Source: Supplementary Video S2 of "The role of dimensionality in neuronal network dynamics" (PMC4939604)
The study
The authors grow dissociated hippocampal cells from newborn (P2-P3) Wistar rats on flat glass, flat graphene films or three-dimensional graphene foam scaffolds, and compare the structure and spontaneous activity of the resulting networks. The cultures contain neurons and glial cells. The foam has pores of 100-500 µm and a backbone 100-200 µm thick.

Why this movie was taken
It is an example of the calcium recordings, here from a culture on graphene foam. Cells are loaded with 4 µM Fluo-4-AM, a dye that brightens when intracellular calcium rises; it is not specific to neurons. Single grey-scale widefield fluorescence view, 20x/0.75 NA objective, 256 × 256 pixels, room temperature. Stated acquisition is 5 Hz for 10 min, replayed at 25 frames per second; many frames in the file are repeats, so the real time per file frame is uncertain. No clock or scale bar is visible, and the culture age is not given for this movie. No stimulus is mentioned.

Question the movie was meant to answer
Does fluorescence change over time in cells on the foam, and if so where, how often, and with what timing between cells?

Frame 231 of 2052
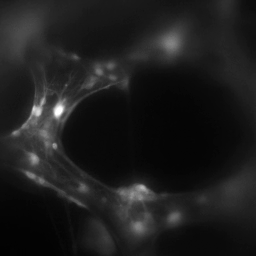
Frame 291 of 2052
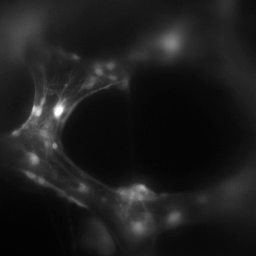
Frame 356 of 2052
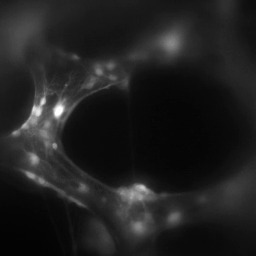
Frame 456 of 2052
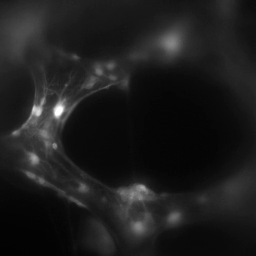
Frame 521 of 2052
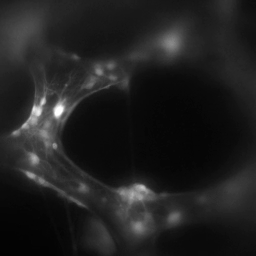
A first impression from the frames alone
A suspended process crossing the pore carries burst-locked calcium signals. Seen: a faint straight strand runs from a pointed corner of cell material on the upper rim to the far-rim cluster. It is more distinct in burst frames such as 1191 and 1716 than in quiet ones. The notes find that it brightens with most strong bursts but not clearly at the moderate event at 1517. Established: action potentials can admit calcium into axons and dendrites. Inference: the strand may be a free-standing neurite that shortcuts the curved backbone. Its straight path and the pointed anchor suggest tension. It is not shown that it links two active partners.

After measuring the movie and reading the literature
Pore-crossing fibre flashes with bursts, already published
A thin straight fibre hanging across a hole in the scaffold brightens with 18 of 19 later bursts of the surrounding cells, but the source paper already shows and plots such calcium-active fibres crossing pores.

What cannot be tested comes first. There is no marker, tetrodotoxin, cut or z-section for this strand, so its cell type, its attachment at both rims, its tension and any shortcut role are unproven. It is one strand in one field.

The strand itself is real: a straight line about 180 µm long, running in projection from a pointed corner on the upper rim to the bright far-rim cluster. The worry was stray light, because the empty pore beside it also brightens in bursts (r = 0.94), and raw strand pixels rise 23%, no more than the raw cluster. After subtracting the pore on both sides, the strand still rises by 90% in strong bursts.

The counts divide the movie. After frame 1050 the strand responds in 18 of 19 events, six empty parallel lines respond in 0 or 1 each, and its slope on the cluster is three times what scattered light would give. Before 1050 it responds in 7 of 11, but one empty line also passes in 6 of 11, and the slope is just that of scattered light. So I claim a calcium-like signal for the later bursts only. The signal follows the cluster with no lag at the available sampling. Averaged bursts brighten all five segments, but event by event the middle segment passes in only 6 of 30.

The first reader was right about 1517: the strand stays flat while the cluster rises. The strand's relative response doubles in the second half, and a neighbouring strand that responds in 30 of 30 shows the reverse. Recruitment of its parent neuron would explain this, but the strand is also somewhat sharper later and the file is compressed.

A neurite is the likeliest identity (inference). Glial waves on foam travel at 5-7 µm/s, while neurite signals appear almost instantaneous. Yet about 80% of foam astrocytes bear processes, so glia remain possible. Straightness suits tension, but no movement was resolved. Both rims share the bursts, so correlation does not show a link.

The finding is already in the source paper: neurites cross pores, their calcium transients correlate with neighbouring neurons, and they are called shortcuts. Fig. 5a,b outlines and plots one, and this strand is visible in Fig. 3b. PMC5407555, which I opened, also describes processes bridging pores. Only the possible late recruitment is unreported.

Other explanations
1. Halo or light from burst cells scattered by the strand: about 5% as the whole cause; not excluded for the bursts before 1050. For: raw dF/F 23% against 22% in the cluster, side strips follow bursts (r = 0.94), early slope equals proportional scatter. Against: late slope about three times that prediction, and a +90% rise of local excess exceeds the largest dF/F among brighter pixels, 42%.
2. Glial process: about 13%. For: dye not neuron-specific; about 80% of astrocytes on foam bear processes (Fig. 2h); glia can hang in pores. Against: repeated fast signals with zero lag; the paper gives 5-7 µm/s for glial waves on foam. But quick passive or neurite-on-glia signals also occur (Fig. 3g), so this is not excluded.
3. Non-cellular fibre: about 2%. Against: late non-proportional brightening.
4. Focus drift or codec: cannot make burst locking, but can shape the early-late difference. The strand is sharper later (centre/3-px ratio about 1.07-1.11 early, 1.11-1.16 late) and 62-71% of box pixels are unchanged between kept frames. Against: the 7-px integration keeps the effect (2.41 ± 0.47).

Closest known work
PMC4939604 (opened; source): same kind of strand, same dye, burst-correlated signal and the shortcut reading. Fig. 5a,b is a different field. 
PMC5407555 (opened): hippocampal processes bridge pores in elastomer scaffolds and calcium synchrony is measured; no trace of a bridging process in the passages read. 
PMC5478281 and PMC5660205 (search results only): axon tension, no pore-crossing calcium signal. 
Left as new: only the possible late recruitment of this one strand.

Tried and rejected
Halo as the sole cause (late bursts reject it, early ones do not). Chance coincidence. My earlier claim that early silence rules out scatter: withdrawn, since the early slope equals proportional scatter. Whole length in every event: withdrawn, middle segment 6 of 30. Direction of travel and burst-linked movement: not resolved. Focus as the cause of late recruitment: weakened by wide integration, not excluded. Literature searches found no closer independent case.

